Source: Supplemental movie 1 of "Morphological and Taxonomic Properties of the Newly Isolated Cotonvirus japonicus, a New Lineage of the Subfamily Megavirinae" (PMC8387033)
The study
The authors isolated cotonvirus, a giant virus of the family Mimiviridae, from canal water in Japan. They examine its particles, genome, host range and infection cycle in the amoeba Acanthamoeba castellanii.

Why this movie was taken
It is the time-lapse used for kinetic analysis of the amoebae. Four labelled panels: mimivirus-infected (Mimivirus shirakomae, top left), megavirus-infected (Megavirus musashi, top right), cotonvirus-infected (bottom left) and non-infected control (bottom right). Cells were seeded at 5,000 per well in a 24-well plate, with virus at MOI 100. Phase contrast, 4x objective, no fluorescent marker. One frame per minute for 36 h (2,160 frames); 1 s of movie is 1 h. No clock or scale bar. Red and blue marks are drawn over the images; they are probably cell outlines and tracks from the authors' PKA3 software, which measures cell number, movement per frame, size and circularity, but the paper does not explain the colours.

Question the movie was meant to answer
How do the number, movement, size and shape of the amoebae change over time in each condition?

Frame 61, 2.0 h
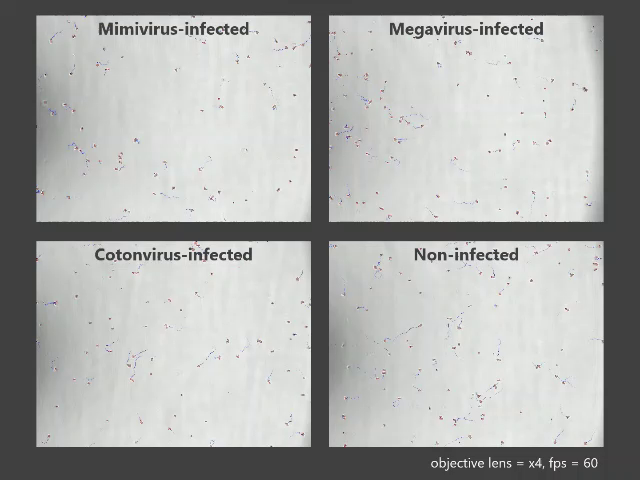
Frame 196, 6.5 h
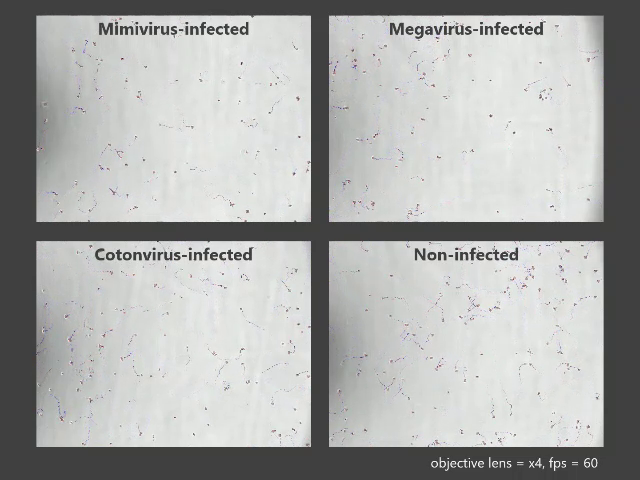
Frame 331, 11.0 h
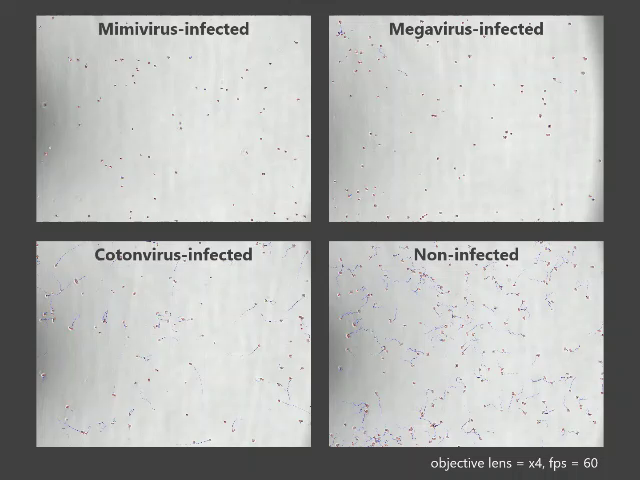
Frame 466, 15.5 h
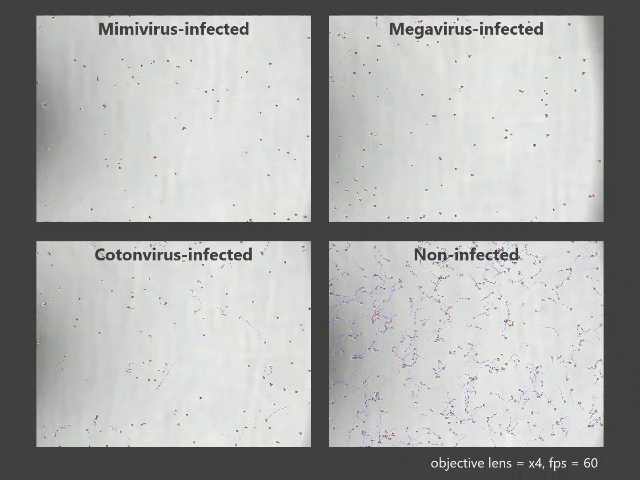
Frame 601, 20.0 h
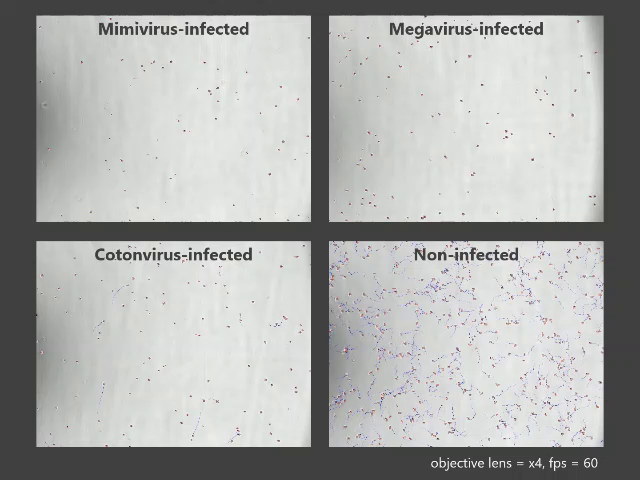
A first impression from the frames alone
Cotonvirus-infected amoebae stop increasing about 9 h before half of them stop crawling. Frames: the cotonvirus-infected population rises to about one and a half times its start by about 5 h, then stays flat. Winding tracks remain widespread until about 13.3 h, and half-arrest comes at about 14.5 h. The uninfected population keeps multiplying over the same hours. Inference: cotonvirus may block host division early while sparing actin-based crawling, so there would be a long phase of motile, non-dividing, probably infected cells. Such carriers could disperse the infection. Caveats: the early gain could be cells settling or crawling into the field, and slow division balanced by loss would also look flat.

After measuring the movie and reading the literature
Infected amoebae stop increasing but keep crawling
In the one filmed well given the giant virus cotonvirus, the number of amoebae stayed flat from about 5 to 14 hours while about 70% of them kept crawling until about 9 hours and half the crawling was lost only at about 14 hours, whereas uninfected amoebae kept multiplying.

Whether the amoebae truly stop dividing could not be tested directly. Cells are 3-4 pixels wide, my fission detector found none in 381 control cell-hours where growth is obvious, and there is no infection marker, replicate well or described mock inoculum.

What can be seen is clear. In the one cotonvirus well, amoebae in the field rise from 51 to 83 by hour 5 and then stay at 75-82 in nine of nine hours through hour 14. The slope from 5 to 10 h is zero within 0.05 per hour, while the uninfected well grows at 0.14 per hour, a doubling in about five hours. Over hours 5-9 about 70% of the cotonvirus cells are travelling, with steps close to those of control. Half of this is lost only at 14.25 h, against 7.75 h for mimivirus and 8.25 h for megavirus.

The crawlers are unlikely to be a spared uninfected group: they number 65-71 in five of five hours, while control crawlers go from 76 to 154, and almost all cotonvirus cells arrest later. The paper's micrographs of parallel cultures show early infection at 2-8 h. I infer that exposure to the virus blocks most division early and crawling late (about 65%).

Several measurements pull the other way. Splits exceed merges by about 8.7 per 100 cell-hours at 6-13 h in cotonvirus, offset by disappearances that are probably mostly broken tracks; division balanced by loss is therefore not excluded. The paper's own estimated number creeps upward from about 6 to 17 h. The control moving fraction climbs to 0.83 while cotonvirus stays at 0.70. My megavirus count disagrees with Figure 12, so I withdraw any comparison of the gap between viruses. The early gain is as large in control (1.65-fold) as in cotonvirus (1.73-fold), so 5 h marks failure to follow control, not a dated arrest.

The paper plots both curves in Figure 12a-d and states both facts separately. The nearest paper, from the same laboratory, calls inhibited division universal, says that Mimivirus shirakomae leaves its host behaving normally for many hours, and proposes that infected cells carry virus farther. What is left is a measured lag of about 8-9 h in one cotonvirus well: a new case of a known kind. Cause and dispersal are untested.

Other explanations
1. Division balanced by loss (about 15%). For: split-minus-merge 8.7 per 100 cell-h and disappearances 115 versus appearances 81 at 6-10 h. Against: net edge flow is +2.0, not outward; the paper places lysis after about 24 h; disappearances are probably mostly track breaks, since even the control shows 86 versus 59.
2. Non-viral inoculum effect (about 12%). The virus stock was purified into PBS and a mock inoculum for the control is not described; dilution or particle uptake could slow growth without stopping crawling. Against: later arrest has virus-specific timing. Not testable here.
3. The crawlers are uninfected (about 5%). Against: they should double in about 5 h; they stay at 65-71. Infection of single cells is not shown.
4. Counting or overlay artefact (about 3%). Blue trails inflate low-threshold counts, but the plateau holds at 3 of 3 thresholds and the control rises by the same method. The 4-h glitch of Fig 12a,c is slight in my counts. The megavirus mismatch with Fig 12 shows that the count is not perfect.

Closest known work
Nearest: PMC8552732 (opened), same laboratory, host and software. For kyotovirus, Mimivirus shirakomae, medusavirus and Pandoravirus japonicus: particle number does not increase, and inhibition of division is called universal. M. shirakomae leaves host cells behaving normally until about 18 hpi, and the authors propose that infected cells migrate and carry virus farther, with timing perhaps general to Mimiviridae. Pandoravirus at MOI 1 inhibited division with almost no other change. Same: no increase, preserved motility, dispersal idea. Left as new: only that this also holds in a cotonvirus well, with a measured lag. I read its text, not its figures.
PMC6988830 (opened): kyotovirus and hokutovirus numbers track control early, then flat from 12 h; steps shortened by about 12 h.
PMC11285858 (opened): half-loss times of velocity for APMV, tupanvirus and M4; no division analysis in the passages read.
PMC10100661 (opened): medusavirus-infected cell number unchanged; motility not used.
PMC5091012 (opened): Legionella blocks A. castellanii DNA replication and division, and alters motility too.
PMC6336878 (abstract opening only): tupanvirus-infected amoebae aggregate with uninfected cells and spread virus.

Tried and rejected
Low-threshold counts: trail dots counted as cells. Single-cell fission scoring: failed its positive control, so no claim. Split/merge/appearance/edge budget: too noisy to decide, and partly against the reading. A cross-virus comparison of the gap, made in my first version as '2-3 h for its relatives' and 'all three level off at 5-6 h', is withdrawn: megavirus was flat from the start in my counts and rises in Fig 12. Exact plateau time: confounded by settling. Size and circularity were not re-measured (cells 3-4 px). Movie S2 not opened (fixed cell).

